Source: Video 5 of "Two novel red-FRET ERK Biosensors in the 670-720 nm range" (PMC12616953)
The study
The authors build two red/far-red FRET biosensors for the kinase ERK, REKAR67 and REKAR76, and test them in living MCF-10A human mammary epithelial cells, alongside the existing CFP/YFP ERK sensor EKAREN4.

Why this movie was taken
It tests a mutated sensor, REKAR67-T/A, in which the threonine that ERK phosphorylates is replaced by alanine. The cells also express EKAREN4, not shown here. The sensors are localised to the nucleus. One panel shows the pseudo-coloured ratio of the miRFP670nano3 (donor) and FRET720 channels; the colour bar runs from 0.4 (dark red) to 0.8 (yellow-white). In the paper's matching figures white means low FRET and red high FRET. EGF (100 ng/mL) is added at 30 min, and the MEK inhibitor PD-0325901 plus the EGFR inhibitor gefitinib (500 nM each; "PD/Gef") at 2.5 h; labels at top right name the additions. 20x objective, one image every 6 min; printed clock 0.1 to 8.1 h. The scale bar length is not stated for the movie.

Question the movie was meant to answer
Does the ratio signal of the mutated sensor change after EGF or after the inhibitors, and if so, when and in which cells?

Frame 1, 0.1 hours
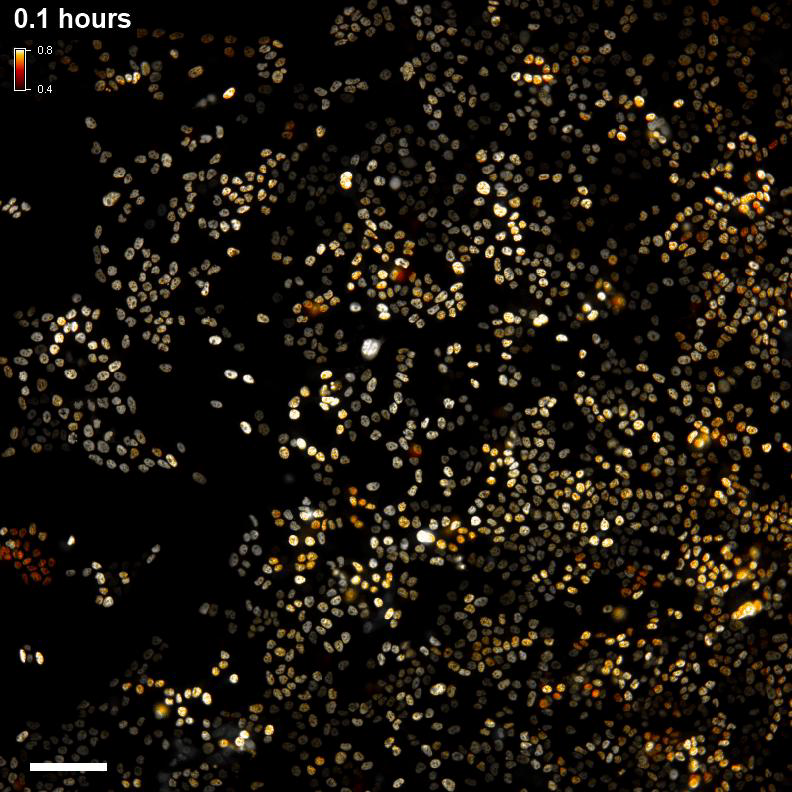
These MCF-10A mammary epithelial cells carry an ERK sensor that should not be able to report ERK. In the working pathway, EGF activates EGFR, which signals through Ras, Raf and MEK to ERK, and active ERK enters the nucleus. There it would phosphorylate a threonine in the sensor; in EKAR-type designs a binding domain then grips the phosphothreonine, bringing donor and acceptor together and raising FRET, here a fall in the ratio. With alanine at that site, the switch should stay open even when ERK is active. EGF, then EGFR and MEK inhibition, will test whether anything besides this phosphorylation moves the signal.

The cells are now in their pre-EGF baseline, spread as epithelial patches that are denser on one side and broken by open gaps. The sensor fills the nuclei but leaves dark spots, probably nucleoli. Most nuclei sit near the top of the ratio scale, indicating low FRET, yet scattered cells and small clusters read lower, most strikingly one isolated island. Since the ERK site is missing, these differences probably reflect sensor expression, biliverdin loading of the fluorophores or clonal descent; out-of-focus cells may also distort some ratios. Each cell must therefore be compared with its own baseline.

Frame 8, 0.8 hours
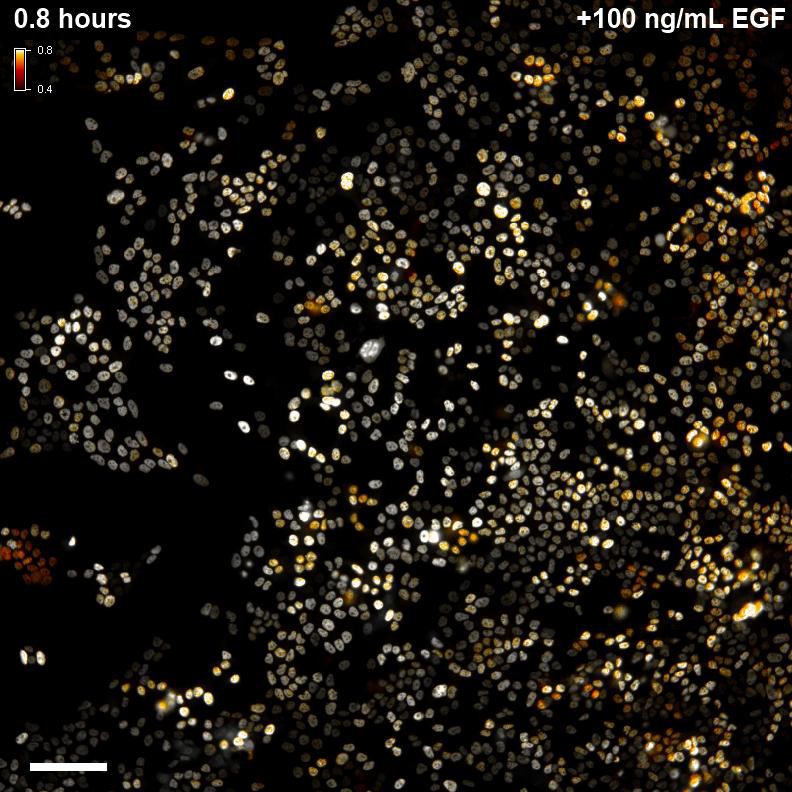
EGF has now been in the medium for roughly a quarter of an hour, and ERK is active although this sensor does not say so: in the companion EKAREN4 movie of this same field, almost every nucleus shifts to high FRET by 0.7 h. The mutated sensor gives no ERK-like response, with no population dropping toward the low-ratio end.

Instead, about nine in ten nuclei step slightly the other way. Their ratio is flat through baseline, jumps at 0.7 h and gains little more by 0.8 h, reaching only about 0.007 above its start; a working REKAR67 in another field falls by about 0.09. The rise is clearest in the sparse patches and mid-sheet, smaller but present on the dense side, and barely detectable in the low-reading island. The timing fits the EGF addition, but the direction is wrong for threonine phosphorylation. Nuclei stay about as sharp, so gross defocus is unlikely; a medium, temperature or pH effect, or an ERK-independent EGF effect, remains possible.

The cells do respond: nuclei move two to three times farther between frames than before EGF, and the very large central cell flattens, revealing two bright lobes. On the dense side, one cell rounds from 0.4 h, before EGF, probably entering mitosis.

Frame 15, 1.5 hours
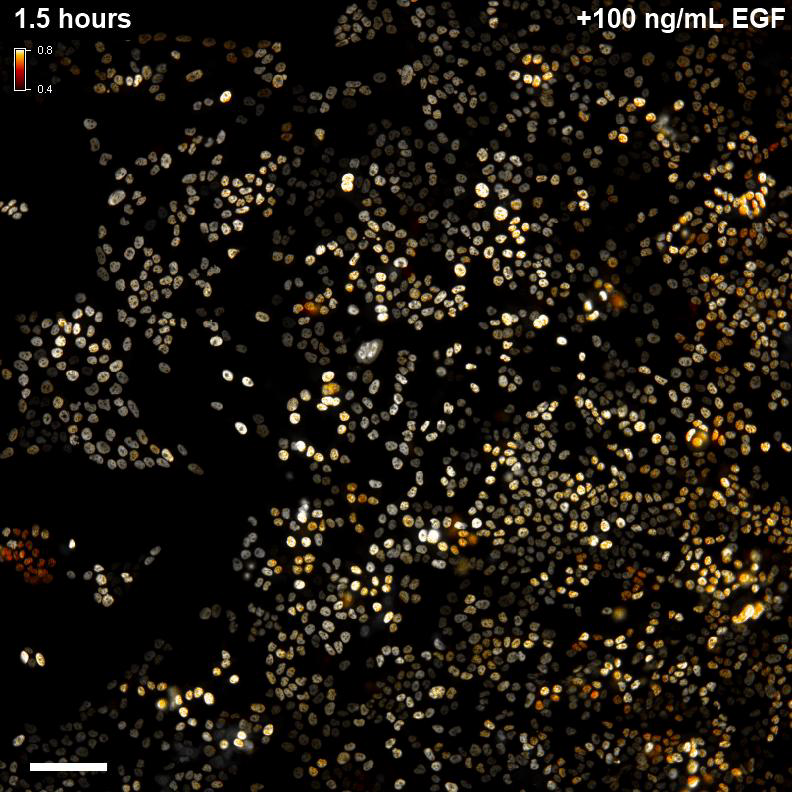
The small rise that followed EGF only partly fades. It eases back mostly within the first 10 to 15 minutes of this interval, then holds about half its height through 1.5 h, roughly 0.003 to 0.004 above baseline, with four in five nuclei still above their own start. The early overshoot fits a passing disturbance from adding medium, such as temperature or pH. The remainder needs a longer-lasting cause, perhaps a stable change in medium or optics, or a weak ERK-independent effect of EGF. Neither part moves toward higher FRET than at baseline, as ERK phosphorylation would.

An hour after EGF, ERK is still active in most of these cells: EKAREN4 in the same field has recovered only partly, yet the mutated sensor shows no broad move to high FRET. The low-reading island still reads low and its neighbours high, so these differences look like stable properties of individual cells or clones.

The nuclei keep shifting, now by about a tenth of a nuclear diameter per half hour, twice their pre-EGF movement, so the EGF response in cell behaviour continues. The rounded cell on the dense side splits into two daughters at about 1.0 h.

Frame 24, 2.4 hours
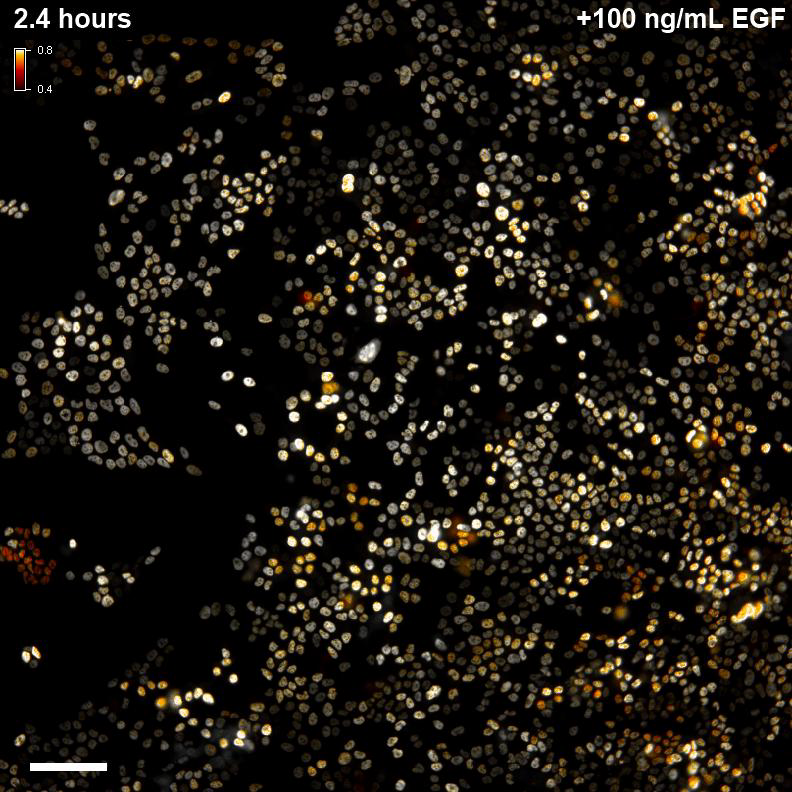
The mutated sensor holds a near-steady readout almost two hours into EGF, as expected if its reporting depends on the missing threonine. ERK itself has not gone quiet: in the companion EKAREN4 movie most nuclei remain shifted, with only about one in ten back near baseline. Here almost no nucleus makes a sustained fall, whereas most nuclei carrying a working REKAR67 change clearly over this part of the treatment. The dense side does drift slightly upward, by about 0.005 in ratio since 1.5 h, away from an ERK response; its cause is unclear.

The cells are more mobile than before EGF. Their nuclei shift by about 7 to 8% of a nuclear diameter per half hour, less than just after EGF but still well above baseline, and the large central cell changes outline. EGF-driven MCF-10A migration needs MEK and ERK in transwell assays (PMC1524963), so this movement is probably part of the ERK response the sensor cannot report. The isolated island still reads low, further supporting a fixed cell or clone property. This is now the baseline for the inhibitors: if residual phosphorylation at another ERK site were holding FRET up, blocking EGFR and MEK should raise the ratio.

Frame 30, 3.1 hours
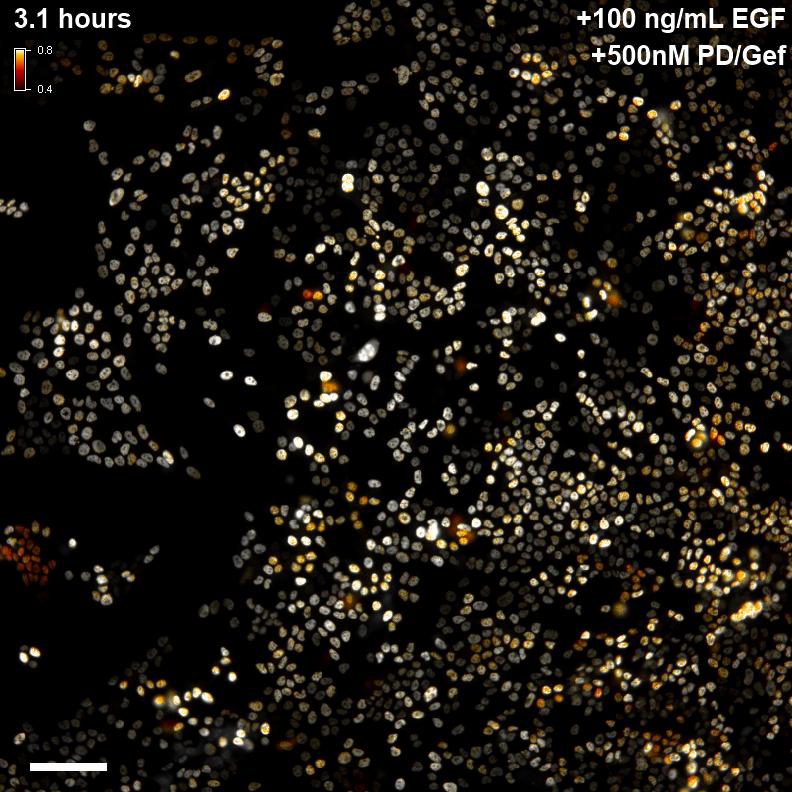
The inhibitors have only just reached these cells: PD/Gef is first labelled at 3.1 h, so by the printed clock they were added about 2.5 h after EGF, not at 2.5 h. Until then the mutated sensor holds its level through 2.9 h, with no ERK-like pulses.

At 3.1 h, about three in four nuclei step slightly upward in ratio, toward lower FRET, by about 0.004. The dense side rises as much as the middle of the sheet and the sparser patches; only the low-reading island shows no clear change. Loss of ERK phosphorylation would push a working sensor this way, but EGF, which does the opposite to ERK, was followed by a similar small rise. A shared effect of adding medium, such as temperature or pH, is therefore more likely. Blurred, low-reading bodies appear at the same moment, probably loose cells stirred up by the addition. A fade like that after EGF would support this; a lasting rise would suggest residual drug-sensitive phosphorylation or a direct drug effect.

Beside the large central cell, one nucleus loses its sharp edge at 2.8 h and becomes a pale, rounding body by 3.1 h, so this cell is probably entering mitosis, having begun before the drugs.

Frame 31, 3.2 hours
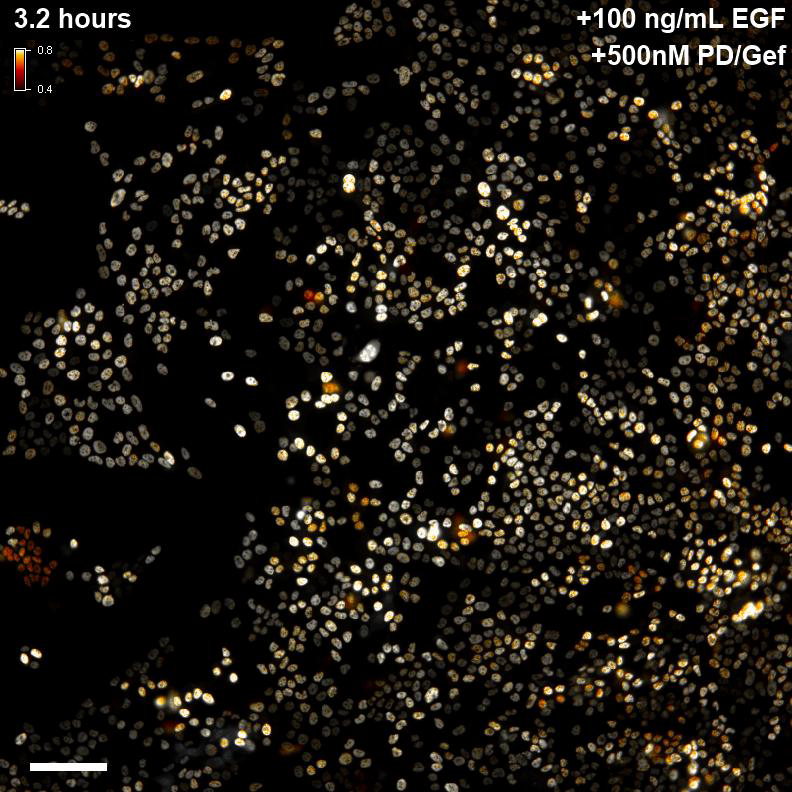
Within about 6 minutes, the small rise that came with PD/Gef is already receding. Many nuclei in the middle of the sheet and the sparser patches slip back slightly from the top of the ratio scale, toward higher FRET. Inhibiting EGFR and MEK should let phosphatases strip ERK and its substrates over minutes, so a sensor losing phosphorylation should keep rising or hold its new level. The mutated sensor does the reverse, which weakens residual drug-sensitive phosphorylation as the cause and favours a brief disturbance from adding medium, such as focus, temperature or pH, as after EGF. The step is small, and one frame cannot show whether it has finished.

The low-reading island stays low, and the dense side changes little, so cell-to-cell differences survive the drugs. The blurred, low-reading bodies largely stay in place, so they are probably settled on or attached to the sheet rather than still drifting.

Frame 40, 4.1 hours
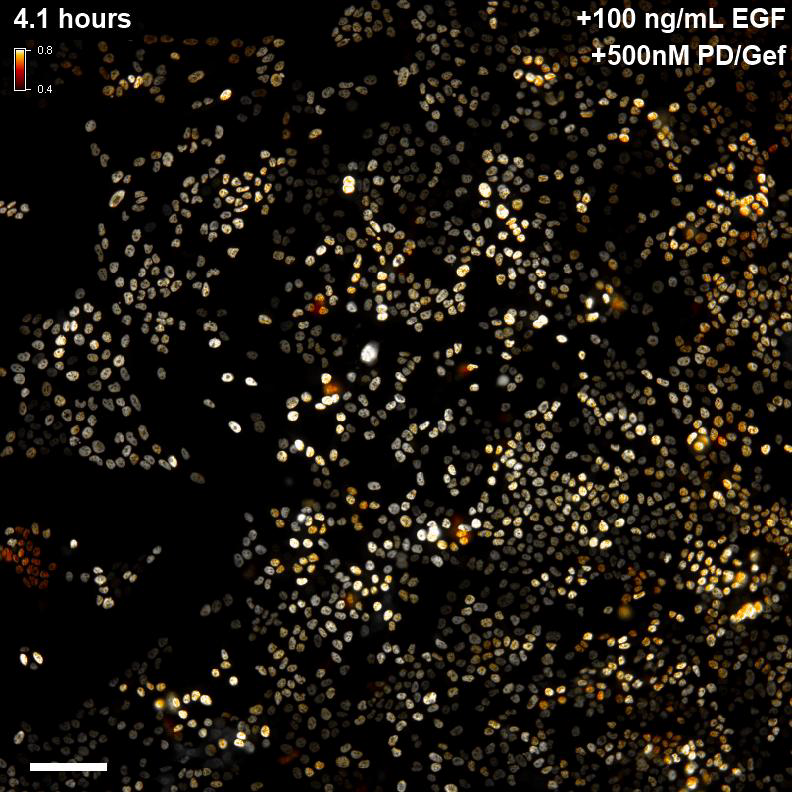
The mutated sensor now shows no lasting response to EGFR and MEK inhibition. The rise that came with the drugs finishes fading by about 3.7 h, on the dense side as well as in the middle of the sheet and the sparser patches, and the ratio then holds at its pre-drug level to 4.1 h. The isolated island stays low.

The drugs have worked on ERK: in the companion EKAREN4 movie nearly all nuclei are back at baseline FRET by 3.3 h. A working REKAR67 in another field likewise loses FRET and stays at a higher ratio than under EGF. Here the ratio returns to where it was while ERK was active, so residual ERK phosphorylation was not measurably holding the sensor closed. The brief rise also resembles the early part of that after EGF, strengthening the case for a shared medium-addition effect.

The cells now slow down, their half-hour movement falling back to about the pre-EGF level by 4.1 h, as expected if EGFR–ERK signalling was driving it. The large central cell draws in its outline. The rounded cell beside it splits into two daughters at 3.6 h, and others round up during the interval, so the drugs do not stop cells from dividing.

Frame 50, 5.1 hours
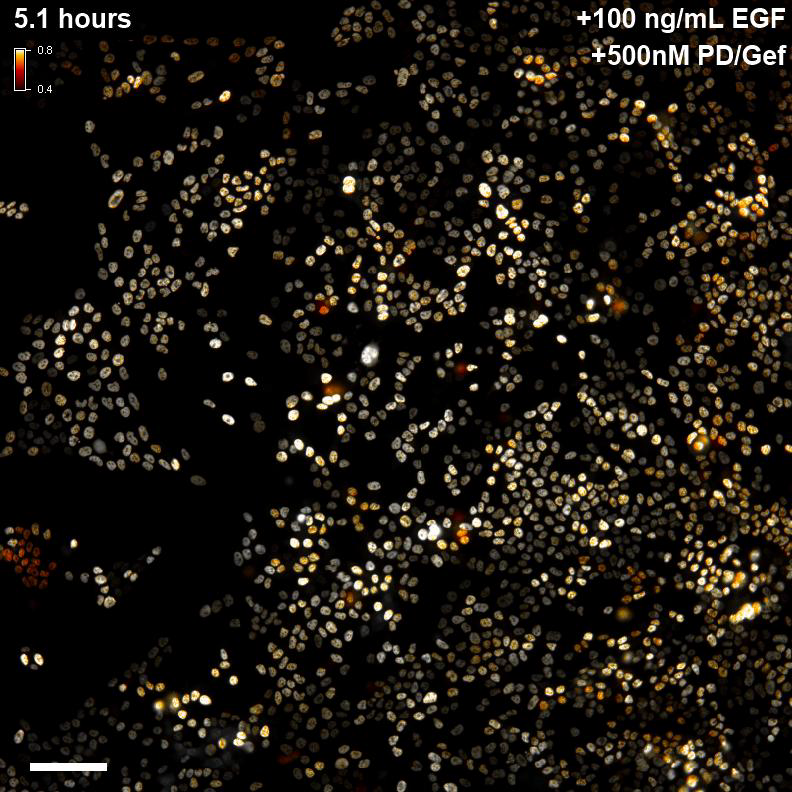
The mutated sensor has settled: roughly two hours into EGFR and MEK inhibition, most nuclei hold the ratio they had at 4.1 h, with only flicker between frames and no coordinated shift in the sparse patches, the middle of the sheet or the dense side. With ERK probably silenced by now, a working sensor would be expected to sit at a higher ratio than during EGF. The absence of such a plateau argues against appreciable drug-sensitive phosphorylation holding FRET up. The steady level also makes continuing bleaching a less likely influence on the ratio. The isolated island still reads low, as it has through both treatments.

The cells stay viable but move little, no more than before EGF. Near the centre, a rounded cell that had lost its sharp nuclear outline splits at 4.2 h into two separating bodies, which condense into neighbouring daughter nuclei; another cell, higher in the sheet, divides at about 4.6 h. Cells that have already committed to mitosis can therefore finish it without EGFR–MEK signalling, in line with the pathway's better-known role earlier, in the decision to enter the cell cycle.

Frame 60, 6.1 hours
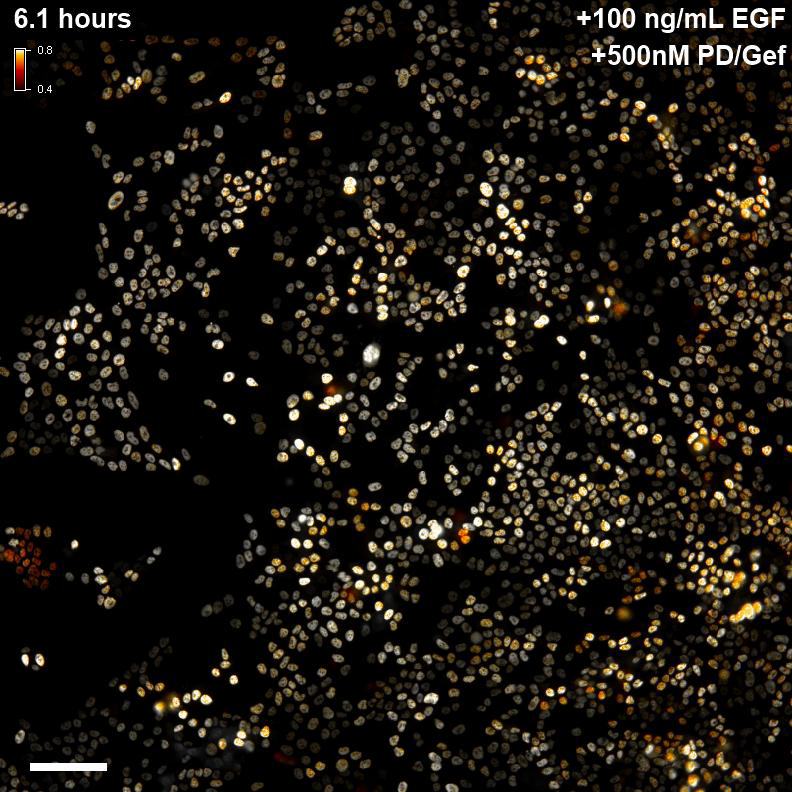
The mutated sensor still holds its level three hours into EGFR and MEK inhibition: nuclei across the sparse patches, the middle of the sheet and the dense side show only flicker, and the isolated island keeps its low ratio. With the drugs still present, ERK is probably still suppressed. The missing late change also argues against a slow, drug-driven shift in the fluorophores, though a very small one could hide in the flicker.

What changes is the cells themselves. At least two more complete division here, with daughters separating at about 5.8 and 6.0 h. In the middle of the sheet another nucleus turns round and smooth, then at 5.7 h abruptly spreads into a pale, blurred body, as expected when the nuclear envelope breaks down and the nuclear sensor spills into a rounding mitotic cell. Two blurred, low-reading bodies fade or vanish within about 15 minutes of 5.1 h, while the nuclei around them stay put. They were probably loose cells or debris, only weakly attached rather than firmly settled as I suggested earlier, so their low ratio should not be read as signalling.

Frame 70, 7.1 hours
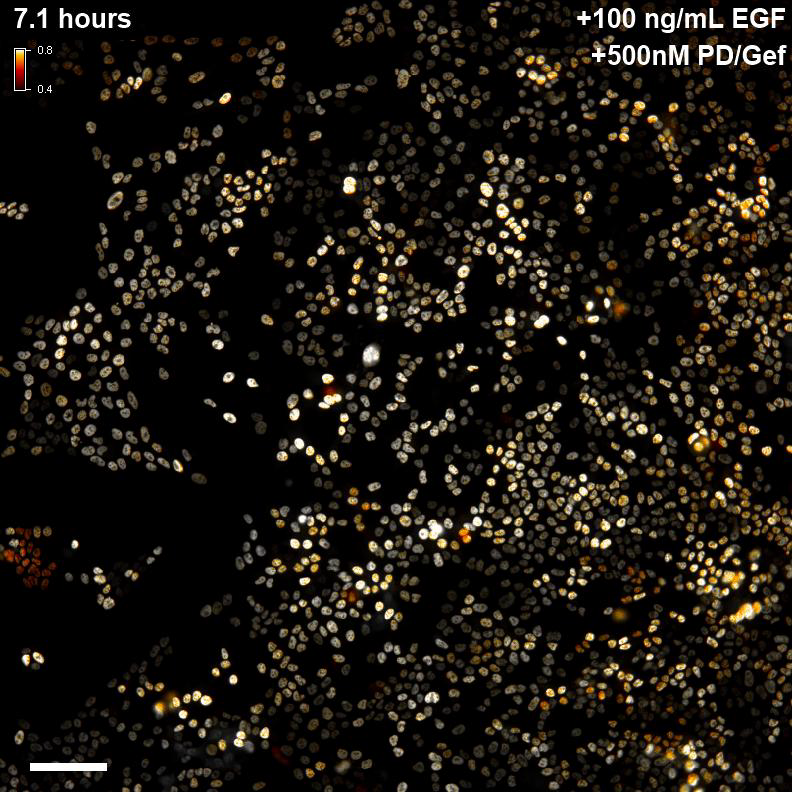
The mutated sensor remains unresponsive four hours into EGFR and MEK inhibition. Nuclei in the sparse patches, the middle of the sheet and the dense side hold their ratios with only flicker, and the isolated island stays low. ERK is probably still suppressed, so this repeats the earlier plateau rather than testing anything new. It does make a delayed drug effect on the sensor less likely.

The pale, blurred body in the middle of the sheet proves to be a mitotic cell. It elongates at 6.3 h and splits at 6.4 h into two bodies, which shrink and sharpen into a pair of daughter nuclei, about 40 minutes after its nuclear outline was lost. At least two cells elsewhere also divide between 6.2 and 6.3 h, so division continues more than three hours after the drugs; these cells had probably passed the stage at which they need growth-factor signalling. The daughters keep the ratio of their surroundings, with no signalling change in the attached epithelium. A low-reading blurred body beside a bright cluster lower in the sheet disappears, probably a loose cell or debris, while one near the large central cell persists.

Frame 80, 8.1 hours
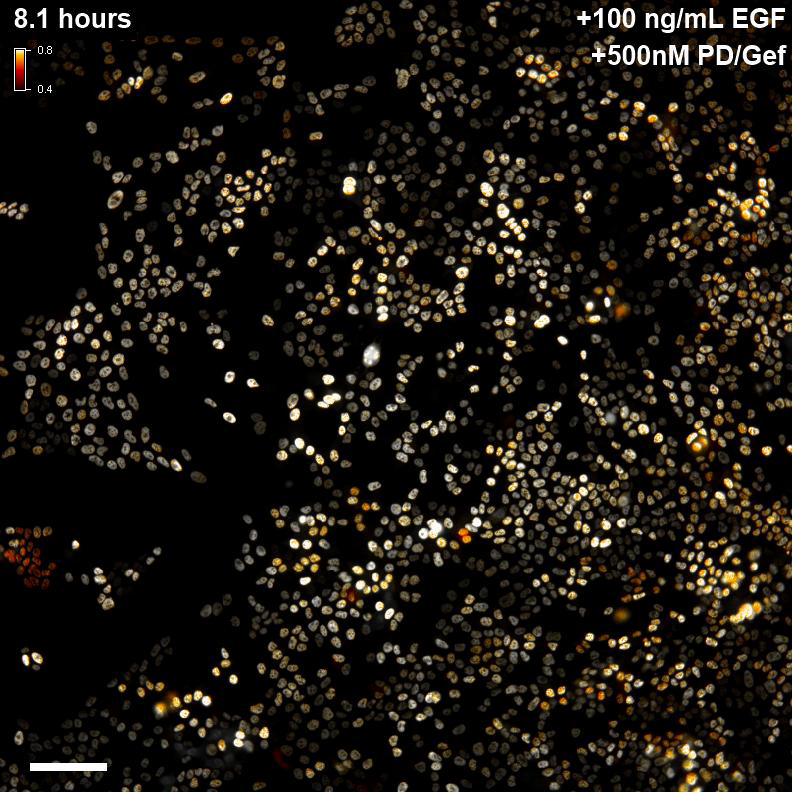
The mutated sensor ends as it has stayed since about 4 h: five hours into EGFR and MEK inhibition, nuclei in the sparse patches, the middle of the sheet and the dense side show only flicker, and the isolated island still reads low. Across the movie, then, neither EGF nor the inhibitors produced an ERK-like change in any population I could follow. What did change was tiny: a brief rise after each addition, on top of a rise of about 0.004 in ratio that came with EGF and was not reversed by the drugs. The companion EKAREN4 movie shows ERK going on and off in these same cells, so this supports the missing threonine as the site a working REKAR67 needs to respond.

The cells remain quiet in movement but still divide. A cell on the dense side rounds at about 7.1 h and separates into two daughters near 7.9 h. Another bright, round nucleus toward that side blurs at 7.6 h and stays a pale, rounded body, probably in mitosis, with no daughters by the end. The low-reading body near the large central cell fades between 7.4 and 7.6 h, leaving its neighbours unchanged, so it was probably a loose cell or debris.

